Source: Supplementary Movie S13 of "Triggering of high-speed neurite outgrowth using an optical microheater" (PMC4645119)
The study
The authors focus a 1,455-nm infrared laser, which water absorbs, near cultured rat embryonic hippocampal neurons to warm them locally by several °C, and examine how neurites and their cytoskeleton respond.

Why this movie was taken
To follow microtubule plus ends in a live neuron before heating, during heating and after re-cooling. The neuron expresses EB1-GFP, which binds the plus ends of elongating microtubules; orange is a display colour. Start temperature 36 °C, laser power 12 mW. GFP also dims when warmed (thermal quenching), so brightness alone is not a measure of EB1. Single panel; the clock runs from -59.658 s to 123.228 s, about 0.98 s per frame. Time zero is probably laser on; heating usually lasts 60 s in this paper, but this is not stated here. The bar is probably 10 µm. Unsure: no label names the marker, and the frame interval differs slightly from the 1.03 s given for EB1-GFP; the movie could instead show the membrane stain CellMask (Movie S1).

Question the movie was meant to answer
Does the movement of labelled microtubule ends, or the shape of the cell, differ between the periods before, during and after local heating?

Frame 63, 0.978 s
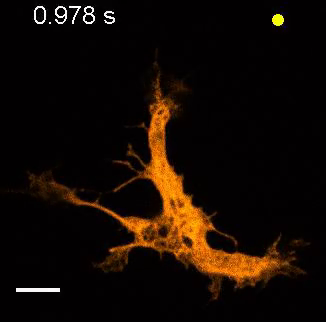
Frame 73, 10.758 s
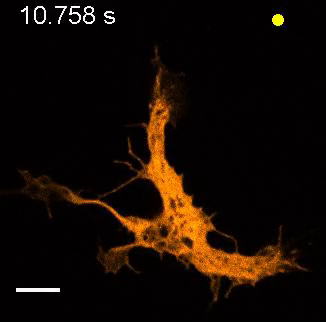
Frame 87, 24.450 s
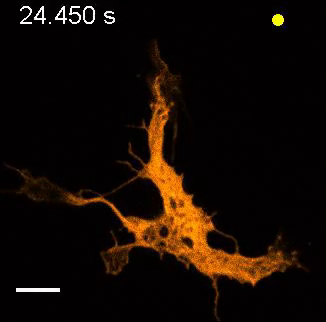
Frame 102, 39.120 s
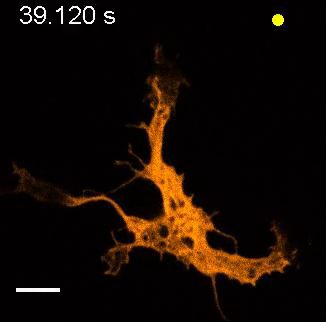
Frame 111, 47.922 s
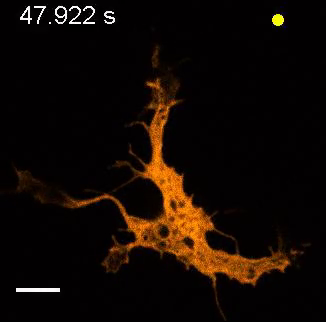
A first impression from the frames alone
The shaft thins only while heated, stops when the heat stops, and does not refill. Frames and earlier measurements: the width held at about 3.6 µm before heating, fell from roughly 15-20 s after laser onset to about 2.3 µm at laser off, then stayed at 2.3-2.5 µm for a minute of cooling. Slow onset, a stop at cooling and no recovery look like a ratchet: cytoplasm or cortex is displaced while warm and has no restoring force afterwards. Established: actomyosin is temperature dependent, and young neurites also widen and thin without heat as actin waves pass. Inference: heat may drive one-way cytoplasm export or cortical contraction. The end of a spontaneous wave is the main rival.

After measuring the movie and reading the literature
One neurite narrows under heat, stays thin
In one neuron warmed by an infrared laser, the base of one thick neurite narrowed by about half and did not widen again in the next minute, but narrowing ran on for 15-20 seconds after the laser went off, none of three other heated shafts halved, and no unheated control exists to show that heat was the cause.

The tests that would settle cause are missing: there is no sham-laser cell, no z-stack and no inhibitor on this cell. What follows is one neurite in one neuron.

The thinning is real. The shaft held at 3.4-3.6 µm for a minute, swelled slightly at laser onset, fell to 2.5 µm by laser off and settled at 2.3 µm. The base lost about half its width, fastest at 30-40 s. Two thresholds agree, drift is about 0.1 px and focus is steady, so GFP dimming is not the reason.

The timing claim fails in part. Four of five segments lost a further 0.3-0.5 µm in the 15-20 s after the laser went off; the fifth had stopped before it. Temperature settles within about 2 s of laser onset, so the shape does not simply follow temperature. 'No refill' holds for the minute filmed, with one small regain.

What moved? The heat-facing edge receded first and the far edge roughly 10 s or more later. In-plane signal fell with width, but the display is near saturation and one row's peak rose slightly, so a taller shaft is possible. Against my reading, the soma gained 2-3% area temporarily and a soma patch was brighter after heating; this leaves export of cytoplasm open, though area returned while the shaft stayed thin.

I favour edge retraction and consolidation of a broad young neurite, perhaps helped by warm actomyosin. Actomyosin is known to set axon diameter. Spontaneous remodelling is almost as likely. Ordinary actin waves move at 2-3 µm/min, too slow for 6 µm narrowing nearly together in 20 s, but other spontaneous change is not excluded.

Repeats speak against a general effect. None of three measurable shafts halved, though heated with a stronger laser. S10 changed from 5.34 to about 5.1-5.2 µm at its stable row; an S11 site lost 13%; in S12 the membrane outline narrowed 26-34% with an unchanged tubulin core, which resembles edge retraction but includes lamella. S1 and S9 had no comparable shaft. In the same cell, lower-right widths were mixed.

The paper does not report it in what I read: text, Fig. 5 and Supplementary Figs S12-S14, including S14, which shows this cell. The nearest paper opened is PMC5660205. New is only the coincidence with heating, in one neurite. Sham cells and z-stacks with blebbistatin would decide.

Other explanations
1. Spontaneous shape change, including the end of an actin wave (about 35%). For: waves transiently widen hippocampal shafts (PMC4805541); soma-started waves retract neurites through myosin II (PMC13538037); only 60 s of unheated film. Against: waves move at 2-3 µm/min, yet about 6 µm of shaft narrowed nearly together within 20 s, with no travelling bulge and steady width before. Heat might speed a wave.
2. Constant-volume shape change, the shaft becoming taller or rounder (about 15%). For: single plane, near-saturated display, and the peak relative to base at row 136 rose from 0.9 to 0.97. Against: at rows 128, 146 and 156 it did not rise.
3. Cytoplasm pushed into the soma (about 10%). For: soma box area rises 2-3% (154.9 to 159 µm²) during heating, and brightness of a soma patch is about 280-298 after heating against 218-243 before. Against: area is back to 154 while the shaft stays thin; brightness may reflect soma height, EB1 or the display. Not tested as a mass balance.
4. Imaging artefact (under 3%): dimming, drift and defocus were checked and rejected.

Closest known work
Nearest: PMC5660205 (opened, passages): Drosophila axons narrow actively through actomyosin against microtubules. Same: lasting narrowing. Differs: about 10%, by stretch or drugs, not heat. Left as new: only the coincidence of halving with heating in one rat neurite.
PMC4805541 (opened, passages): actin waves transiently widen hippocampal shafts; no heat.
PMC13538037 (opened, passages): soma-started waves, myosin-II retraction; length rather than width in passages read.
PMC5741660 (opened, passages): actin waves at 2.2 µm/min, myosin-dependent tip retraction; no heat.
PMC4179426 (opened, passages): cannabinoid-driven myosin-II contraction, thin remnants after retraction; chemical trigger.
PMC8921355 (opened, passages): microheating review; outgrowth and actomyosin responses, no shaft thinning in passages read.
PMC5372798 (opened, passages): actin-wave intervals scale with neurite width; no heat.
PMC7105375 (abstract only): actomyosin skeleton regulates axon diameter in rat hippocampal neurons.

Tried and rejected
Dimming, drift, repeated frames and defocus. Whole-cell thinning: left-neurite box area is flat; lower-right shaft widths are mixed (x=225 4.3 to 4.2; x=245 about 5.1 to 4.0, late; x=265 4.3 to 5.5 µm), while its box area falls 81 to 67 µm², mostly at 20-75 s. So some loss elsewhere in the same cell cannot be excluded. Unstable profiles where the threshold jumped: S10 rows 170 and 200 GFP and row 170 membrane (6.1 to 4.9-5.1 µm, with a jump to 3.1), S11 row 100 and membrane at row 125, S12 first bin of membrane row 90; not counted as repeats. The same function recovers the main case (3.2 to 1.8 µm).

